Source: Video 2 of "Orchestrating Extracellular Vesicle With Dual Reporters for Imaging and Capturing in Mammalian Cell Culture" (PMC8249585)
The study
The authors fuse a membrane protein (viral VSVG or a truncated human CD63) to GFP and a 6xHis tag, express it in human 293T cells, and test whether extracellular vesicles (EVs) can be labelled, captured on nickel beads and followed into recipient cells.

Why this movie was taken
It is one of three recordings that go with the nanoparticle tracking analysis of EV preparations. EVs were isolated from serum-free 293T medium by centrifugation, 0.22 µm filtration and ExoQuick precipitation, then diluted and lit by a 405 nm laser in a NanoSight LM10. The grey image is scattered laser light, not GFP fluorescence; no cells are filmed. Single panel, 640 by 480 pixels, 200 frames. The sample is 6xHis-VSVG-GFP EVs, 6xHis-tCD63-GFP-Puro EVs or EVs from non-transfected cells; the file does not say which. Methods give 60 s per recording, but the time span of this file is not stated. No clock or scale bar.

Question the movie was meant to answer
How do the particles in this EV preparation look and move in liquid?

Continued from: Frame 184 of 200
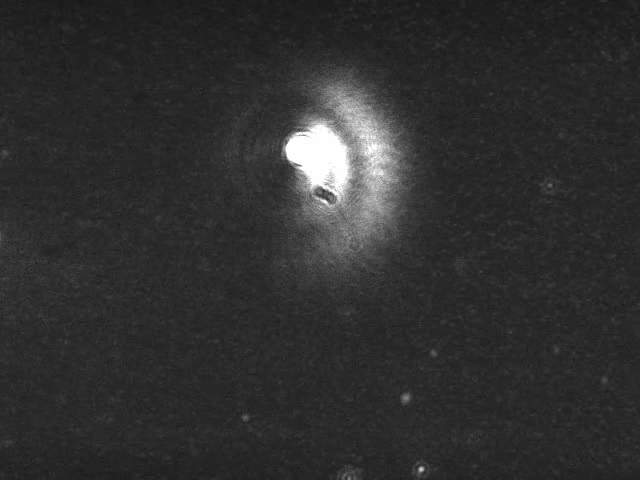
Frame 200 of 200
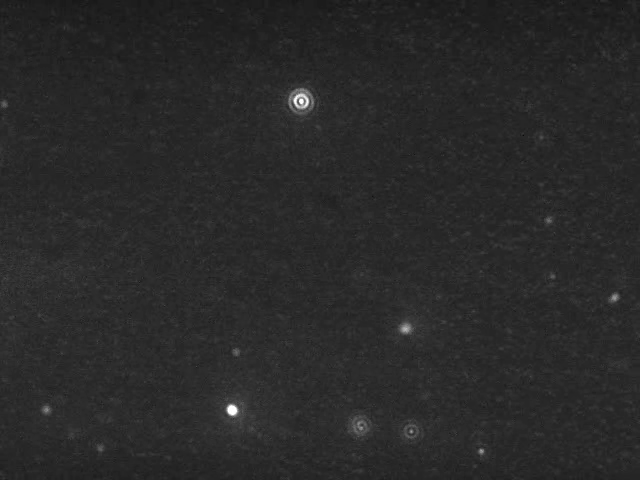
The suspension ends as it began, with particles diffusing individually within a shared current. Their pace differs about twofold: one far-side particle travels roughly 1.7 times the giant's distance and the bright upstream one about 1.4 times. Of two ringed, probably out-of-focus neighbours, one keeps pace with the giant and the other lags and reverses sideways. Flow layers and Brownian motion probably combine here.

The giant collapses, regains a saturated core and one-sided flare, then becomes concentric rings again. Its flare swings somewhat but stays on one flank, which fits rocking at least as well as full tumbling. The small ringed spot does not return as a separate point. Instead the core bulges toward the flank opposite the flare for much of the interval, then is round again at the end, as if a second part had turned closer to the line of sight. That makes a part of the aggregate likelier than an optical ghost, though this remains a guess.

A faint upstream particle brightens sharply and stays strong, while the bright one nearly vanishes and recovers, probably through depth or orientation changes. The movie thus shows a mobile, heterogeneous suspension, but cannot establish vesicle identity or tag content.

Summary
Vesicles shed by 293T cells, isolated and suspended in liquid, have no motor of their own. Water molecules kick each one at random, and smaller particles diffuse faster. Throughout frames 1–200 a shared current also carried them. Diffusion was most obvious in single steps (8–9, 29–30, 46–47, 65–66, 183–184), where some particles stalled, moved sideways or stepped slightly backward. Drift dominated longer intervals. Among longer tracks pace varied more than twofold, and its spread was nearly twice what the particles' random steps predict, whereas their sideways spread matched those steps. So flow itself differed between particles, probably with depth. Brighter particles tended to travel faster but did not diffuse measurably slower, so brightness is a poor guide to size. The two companion recordings drift the same way at a similar pace.

The current renewed the sample. A ringed scatterer was carried out by frame 65. One giant scatterer left at about frame 80, a second having entered at 76 and remaining through frame 200. Both repeatedly flared and collapsed, probably as irregular aggregates turned or rocked, though depth and uneven light may contribute. Smaller particles brightened, faded and sometimes returned independently. Nothing showed vesicles forming, fusing or rupturing. Elapsed seconds cannot be given because the file's time span is unknown.

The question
The movie answers it partly. The particles look sparse and heterogeneous: mostly faint points, some strong compact or ringed scatterers, and an oversized one always in view (frames 1, 21, 47, 78, 141, 200). They move by Brownian steps on a common drift; the pairs 8–9, 29–30 and 183–184 show the random part best, and 9–19 and 91–116 the drift. The rings and halos are optical and do not show vesicle structure. Published guidance treats steady drift as a fault, such as a bubble or leaking seal [PMC3760643]; its cause here is not shown. Without a scale or timing, and with short tracks, I cannot give diameters or concentration. Scattered light also cannot show which particles are vesicles, carry VSVG or tCD63, or bear GFP.

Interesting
1. Two oversized scatterers appear although the medium passed a 0.22 µm filter, and neither companion recording contains one. They may belong to one preparation or be chance contaminants. The second shows a smaller ringed part on one flank (120–141, 177–183), as a clump of several pieces would. Clumping during precipitation could mean that vesicles are lost from counts or delivered to cells in bunches. Their presence is clear, their identity a guess. Compare size-exclusion with ExoQuick preparations, include a no-cell control, and use cryo-electron microscopy.

2. Smaller particles also brighten and fade reversibly. One far-side scatterer nearly vanishes and returns along a single path several times (10–30), so a tracker could count it more than once. It might be a cluster or non-spherical vesicle, but depth changes could do the same, so confidence is low. Depolarised scattering, or three-dimensional tracking with spherical beads as controls, would separate these.

3. Small particles overtake the second giant. One closes on it from upstream (111–134) while another emerges from its glare and draws ahead (127–177). Most likely they lie in faster flow at another depth; if either touched it, it is not strongly sticky. Separation is fairly certain, contact is not. Three-dimensional tracking with flow stopped, adding fluorescence to identify tagged vesicles, would test whether they bind.

